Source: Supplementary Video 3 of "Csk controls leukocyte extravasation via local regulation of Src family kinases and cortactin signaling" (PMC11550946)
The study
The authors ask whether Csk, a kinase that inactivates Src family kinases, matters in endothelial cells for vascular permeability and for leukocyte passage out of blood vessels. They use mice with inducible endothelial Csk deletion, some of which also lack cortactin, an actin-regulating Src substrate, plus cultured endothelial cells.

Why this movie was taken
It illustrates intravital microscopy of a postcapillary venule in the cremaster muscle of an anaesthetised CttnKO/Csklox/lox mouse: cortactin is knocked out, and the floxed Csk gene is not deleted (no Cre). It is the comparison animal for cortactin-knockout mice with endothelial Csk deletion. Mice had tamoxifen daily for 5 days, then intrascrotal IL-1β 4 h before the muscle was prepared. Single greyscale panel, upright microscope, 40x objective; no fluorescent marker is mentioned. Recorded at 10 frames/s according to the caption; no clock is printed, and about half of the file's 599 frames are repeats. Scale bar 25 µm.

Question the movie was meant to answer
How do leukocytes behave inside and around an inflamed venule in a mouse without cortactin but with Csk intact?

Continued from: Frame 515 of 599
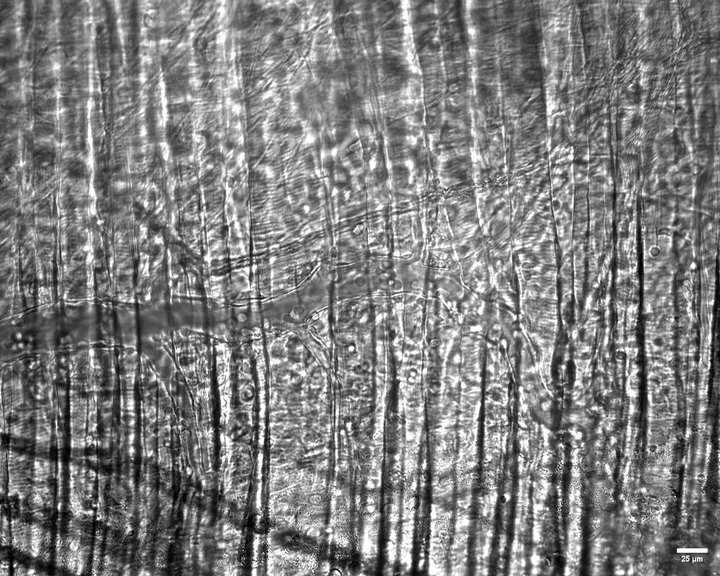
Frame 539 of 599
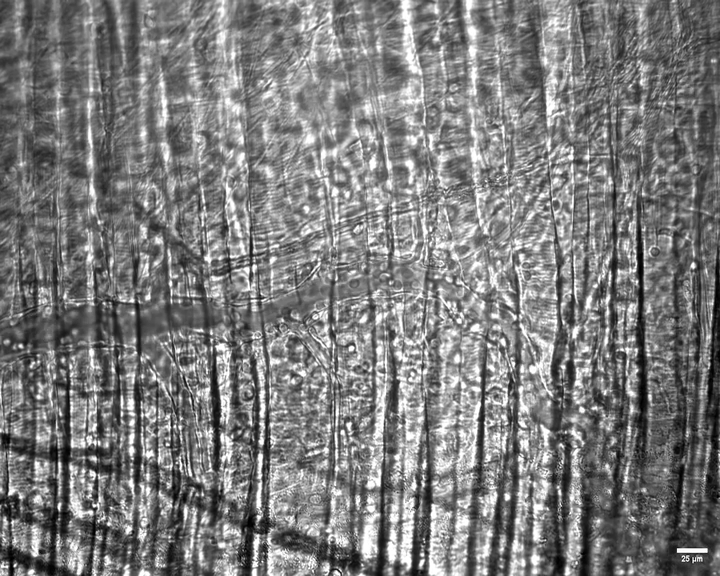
A leukocyte beyond the branch point creeps along the wall of the middle stretch without stopping. This pale round cell moves about 4 µm downstream in 2.4 s, less than 2 µm/s, before it becomes hard to pick out. Steady motion that slow suggests many adhesive bonds, perhaps integrin-assisted slow rolling, and not complete arrest.

Elsewhere leukocytes move faster. In the tributary and at the junction they travel mostly at 4-10 µm/s, and new bright bodies along the inner wall of the junction include such arrivals beside others that stay put. At the far end cells roll through at about 3-4 µm/s, which accounts for much of the change in brightness there; depth accounts for some.

One population thus spans a range of speeds on the same endothelium, fast near the tributary and slow downstream. That is what would be expected if adhesion builds up along the path, but local differences in shear could do the same. Even grey blood still fills the middle stretch, and no transmigration is visible.

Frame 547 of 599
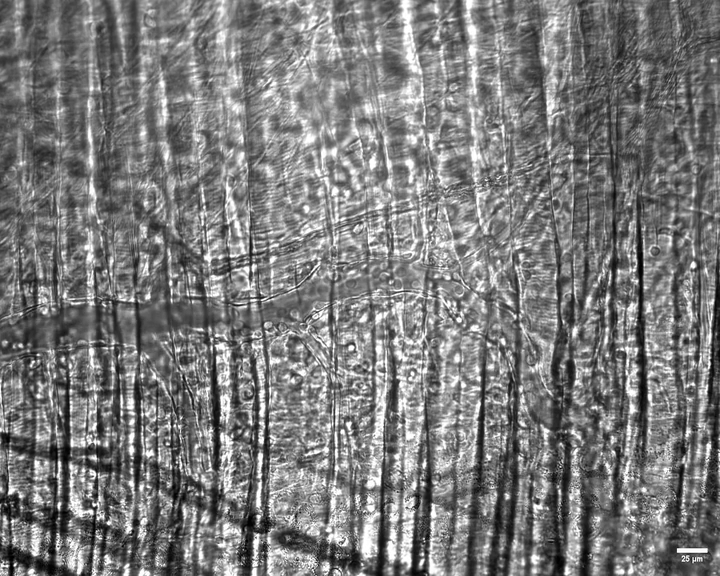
Leukocytes pass from the tributary through the vessel junction while the rest of the venule carries slower rollers. Over this 0.8 s interval cells near the junction move at up to about 10 µm/s, one or more reaching the bend; a body that dims in the tributary is therefore likely to have been carried on, with the sharpening side walls of the bend showing that depth changes too.

Two or three bright bodies by the outer wall at the end of the bend edge downstream by a few micrometres, as slow rollers do. At the far end moving cells cover about 3-4 µm/s. At the branch point a few cells keep their places and become clearer as rings, so arrest there stays plausible.

Because a slow roller covers less than its own diameter in this time, cells that look unchanged are not shown to be adherent. The bright tissue cell below the bend holds its place, and no transmigration is visible.

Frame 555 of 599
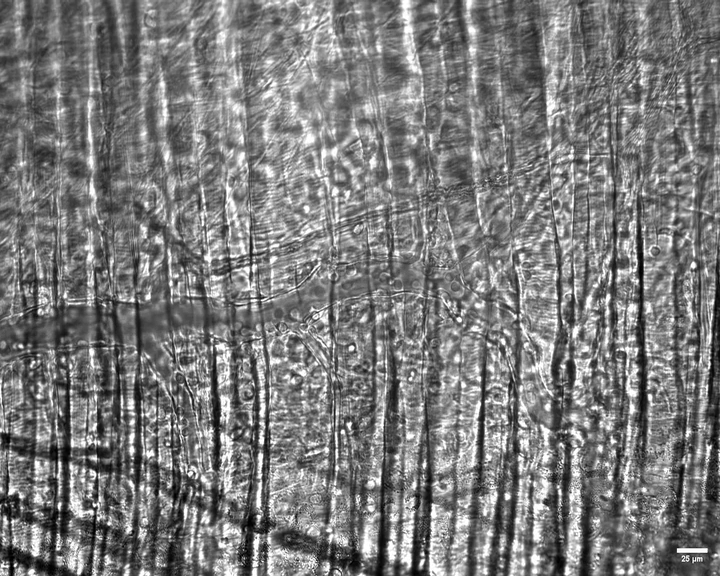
A leukocyte near the outer wall, where the bend meets the small branch, is rolling slowly. Its ring-like outline moves about 4 µm downstream in this 0.8 s interval, near 5 µm/s, while the vessel walls stay put. The shift is only about half a cell diameter, so it is easy to mistake for a held position, but it is steady and in the direction of every other roller.

Behind it other leukocytes approach from the tributary at about 8-13 µm/s, and a bright body seen again low in that vessel fits this supply. Most other round cells in the bend fade into even grey blood, and the cells at the far end dim while moving at about 4-5 µm/s; depth and onward rolling both contribute.

Cells at the branch point hold their places and are better candidates for arrest than the ring. The lumen stays open, and no transmigration is visible.

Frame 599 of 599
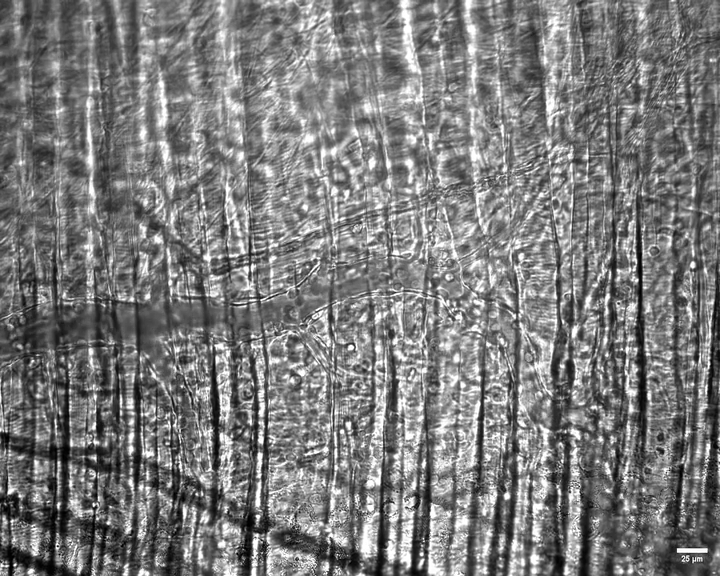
Two leukocytes roll one after the other along the outer wall at the end of the bend. The ring-like one continues for about 6 µm in just over a second and slows almost to a stop. A bright one follows from the junction, first at about 10 µm/s, then near 3 µm/s over the last 1.5 s, covering about 21 µm in 3.2 s. Both slow by the small branch, perhaps because bonds strengthen or flow weakens there. It is the same one-way, slow rolling as in the rest of this 4.4 s interval: about 2-3 µm/s in the bend, 2-5 µm/s at the far end, and up to about 11 µm/s in the tributary.

A few cells at the branch point hold their places, and the bright tissue cell below the bend does not move.

Across the movie, cortactin-deficient endothelium with Csk intact supports abundant slow rolling and a few probable arrests. No crossing was visible, but one minute is too short to judge emigration, and this animal alone cannot show the effect of either gene.

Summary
Inflamed postcapillary venules let leukocytes leave the blood. IL-1β makes endothelium display selectins and integrin ligands, so leukocytes roll, arrest and then cross the wall. Here the endothelium lacks cortactin but keeps Csk.

Over about 60 s (599 distinct frames at 10 frames/s) the venule stayed open and filled with grey blood flowing too fast to resolve. Leukocytes became visible by frame 14 through refocusing, and rolled slowly throughout, all in one direction: from a tributary, through the bend and past the branch point to the far, downstream end. Moving cells covered typically 4-10 µm/s in the tributary and 2-6 µm/s in the venule. A file of four or five rolled in from the tributary (frames 345-437, 34-44 s). One leukocyte slowed from about 8 to below 1 µm/s at the branch point (frames 342-396, 34-40 s). A few bodies stayed still, including one at the junction and one in the bend (frames 387-491, 39-49 s). Depth changes, partly in a 0.6 s rhythm, made cells fade and return. No leukocyte visibly crossed the wall.

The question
The movie answers it largely for rolling, partly for adhesion. In an inflamed venule without cortactin but with Csk, leukocytes roll slowly and abundantly, mostly at 2-9 µm/s, and do not plug the lumen. Firm adhesion looks less common: a few cells hold still at the branch point, in the bend, at the junction and at the far end, but some may lie just outside the endothelium.

Emigration cannot be judged in a minute. Round cells outside the venule are present from frame 1, but their identity and arrival time are unknown. In earlier work cortactin supported ICAM-1 clustering during slow rolling and arrest (PMC9139066); whether rolling here is faster than normal cannot be told from one animal, and neither gene's effect can be judged without the matched groups.

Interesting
1. Leukocytes roll about twice as fast in the tributary (median about 7 µm/s) as in the venule (about 3 µm/s). Lower wall shear in the wider venule, or stronger adhesion built up along the path, could explain it. Confidence is high for the difference, low for the cause. Flow tracers with labelled E-selectin and ICAM-1 would test this.

2. One leukocyte brakes to near standstill beside a cell already at the mouth of the small branch. Local flow, chemokine or integrin engagement could cause arrest there. Confidence is moderate that it arrests, low for why. Labelled leukocytes with β2-integrin or E-selectin blockade would test this.

3. Round cells lie in the muscle around the venule from the start, and the bright one below the bend stays put. Some may be leukocytes that emigrated before recording; resident cells are equally possible. Confidence is low. Labelling neutrophils, macrophages and basement membrane, with unstimulated controls and imaging for 30 minutes or longer, would separate these.

